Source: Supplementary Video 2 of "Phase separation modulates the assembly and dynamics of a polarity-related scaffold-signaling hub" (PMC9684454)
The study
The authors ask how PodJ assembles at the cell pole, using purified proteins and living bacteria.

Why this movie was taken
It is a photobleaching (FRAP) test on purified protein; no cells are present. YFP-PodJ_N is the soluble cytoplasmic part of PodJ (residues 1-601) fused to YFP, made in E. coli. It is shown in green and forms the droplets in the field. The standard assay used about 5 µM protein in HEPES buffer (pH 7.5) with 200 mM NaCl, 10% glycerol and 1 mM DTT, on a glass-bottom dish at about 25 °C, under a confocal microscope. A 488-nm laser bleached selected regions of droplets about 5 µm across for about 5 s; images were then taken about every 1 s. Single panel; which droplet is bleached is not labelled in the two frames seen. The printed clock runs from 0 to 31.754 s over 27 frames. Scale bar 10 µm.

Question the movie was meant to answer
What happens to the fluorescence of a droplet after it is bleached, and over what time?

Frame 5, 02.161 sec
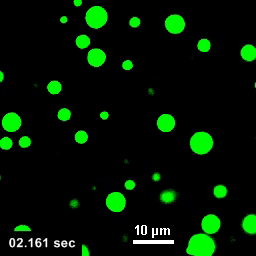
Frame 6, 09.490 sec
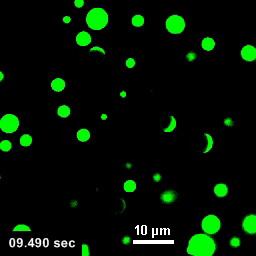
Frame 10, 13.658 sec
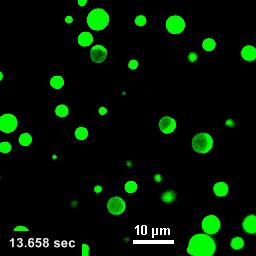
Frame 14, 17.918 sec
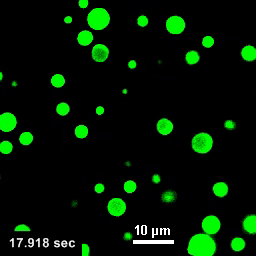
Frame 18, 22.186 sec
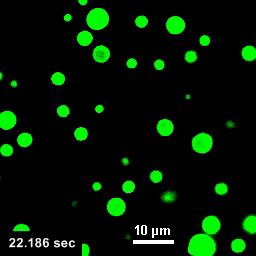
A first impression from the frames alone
Recovery starts as a bright rim, even where no in-plane crescent feeds it, and the core fills last. Seen: one frame after the first post-bleach view, edges opposite the crescents are brighter than the interior beside them. The lower-centre droplet, with almost no crescent, shows a rim around much of its outline while its interior is still dim. Later the dimness retreats to inner patches. Known: blur alone should make an edge dimmer, not brighter. Inference: PodJ_N probably enters across the droplet surface, or travels faster along the interface than through the bulk. A distinct, more mobile surface layer would be new to the notes. An uneven bleach, deepest at the centre, could mimic the late core but explains less well a rim that was dark at first and then overtook the interior.

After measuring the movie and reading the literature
Bleached protein droplets refill from the outside in
In four of four bleached droplets of the bacterial protein PodJ, light returned first around the edge and last at the centre, most simply because fresh protein enters from the surrounding liquid, as already described for other liquid protein droplets.

PodJ_N is the cytoplasmic part of a scaffold protein from one pole of Caulobacter, and it forms liquid droplets in a dish. Here four droplets were bleached almost completely. The question was whether recovery starts as a rim, and how protein gets in. The decisive tests, unsaturated raw data with focal stacks or a rim-only bleach, do not exist for this movie, so the cause below is inferred.

The rim itself is seen. On the side away from the crescent, four of four droplets were brighter near the edge than inside in every frame from 7 to 12. The gradient is smooth and about 1 µm deep, and the core fills last. Unbleached, unsaturated droplets of the same protein in Supplementary Video 3 have no bright edge. One correction: the rim was already faintly brighter in frame 6, at a clipped black level that hides the true start.

In one droplet, the lower-centre one, the supply can be measured: its in-plane light rose about twenty-fold over what its small crescent held. The other three crescents are saturated.

In simulations, a sealed droplet fed by its crescent fits badly in four of four, and entry across the surface repairs this. The closest sealed alternative, a hidden unbleached rim plus recovery everywhere at once, is worse in four of four but clearly so in only one. It needs a first-frame rim much stronger than seen and a rim that fades too soon. An imaging plane off the equator fits poorly in both droplets tested.

Some results go against a simple reading. Exchange alone makes too strong a rim at first in three of four, and the best model still overshoots one droplet and undershoots another. It also needs a uniform part of 22-36%. Reversible YFP bleaching is documented for similar proteins, but slower PodJ variants with the same tag limit its share, so that part is unexplained.

The first reader's entry across the surface is therefore favoured, at about 75%. Faster travel along the interface has no support, but the test could not have detected it.

The paper reports fast recovery and speaks of exchange, but plots spot bleaches and mean curves, not the rim. The pattern is known: whole-droplet bleaching of PGL-3 and coacervates was fitted as diffusion inward from the boundary. What is left as new is only the protein. The movie's near-whole bleaches and the plotted spot bleach need not measure the same process.

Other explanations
1. Sealed droplet with a hidden, less-bleached starting rim plus uniform recovery (about 10%). The test missing before is now run: rms 13.7, 18.8, 14.1, 13.4 vs 11.5, 13.5, 13.4, 12.1 for exchange plus uniform, worse in 4 of 4 but clearly so only in up. It needs a frame-6 rim excess of 25-29 (seen 0.6-11), a rim that fades while the data keep it, and 58-82% uniform recovery, above what the slower YFP-PodJ variants show by 10 s. Black clipping means a milder version is not excluded.
2. Unbleached shell above or below the imaged plane (about 8%). Sealed, offset plane: low only, rms 69, 57, 38.5 for offsets of 3, 6, 9 px. With a uniform part, offset 6 px: 25.2 in low and 30.2 in up, poor in 2 of 2 droplets tested. Not tested in mid and right; a mixed contribution is not excluded.
3. Distinct fast surface layer (about 5%). Adding it to exchange improved the fit in 1 of 4 by 0.1 (mid); it was no better in the rest. Added to the full model, gains were 0.2-0.7 in 4 of 4, but the fitted value stayed near its starting guess of 0.3. A simulated layer of 1-4 µm²/s improved the fit by only 0.2-0.4, so this test could not have found it. Fed by the crescent alone it fails in 4 of 4 (157, 61, 41, 58).
4. Optical edge or compression artefact (about 1-2%). No static rim in the unsaturated control droplets; the gradient is about 1 µm deep.
5. Reversible YFP bleaching alone (about 1%). It gives a rim dimmer than the core in the model; the data are the opposite in 4 of 4.

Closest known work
Nearest: PMC8580480 (passages read; Hubatsch et al., eLife 2021). Whole-droplet bleaching of PGL-3 and coacervate droplets, with recovery along the radius fitted by diffusion inward from the interface. Same: entry at the boundary, late core. Different: other materials, complete bleaching, quantitative profiles; they warn of optical artefacts near the edge. What is left as new: only that PodJ_N droplets do the same.
PMC13645380 (passages read): theory for fully bleached condensates; an inward gradient marks dense-phase diffusion limitation, uniform recovery the other cases. No PodJ.
PMC9758202 (passages read): full, partial and half FRAP; exchange across the interface versus internal mixing. No PodJ.
PMC4169462 (passages read): whole-nucleus bleaches of H2B-GFP recover 6.5-16% by photoswitching. Bears on the uniform part only.
PMC11424094 (not opened; abstract opening): interface resistance can limit exchange.
PodJ search: no other PodJ recovery profile among the titles returned.

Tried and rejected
Sealed droplet fed by its crescent, and the same with surface diffusion; uniform recovery alone and a plane away from the equator; sealed with a hidden rim plus uniform recovery, and an offset plane plus uniform recovery; static optical rim. Withdrawn after checking: that an uneven bleach was dismissed without a fit (now fitted), and that reversible YFP bleaching could freely explain the uniform part (now limited by). A first fit with few evaluations ranked the exchange and uniform models inconsistently and was redone; the surface-layer fit in low (18.2) had not converged. The layer test was insensitive. Recovery fractions were not computed because pre-bleach droplets are saturated. Video 1 is mostly saturated and gave no rim control.

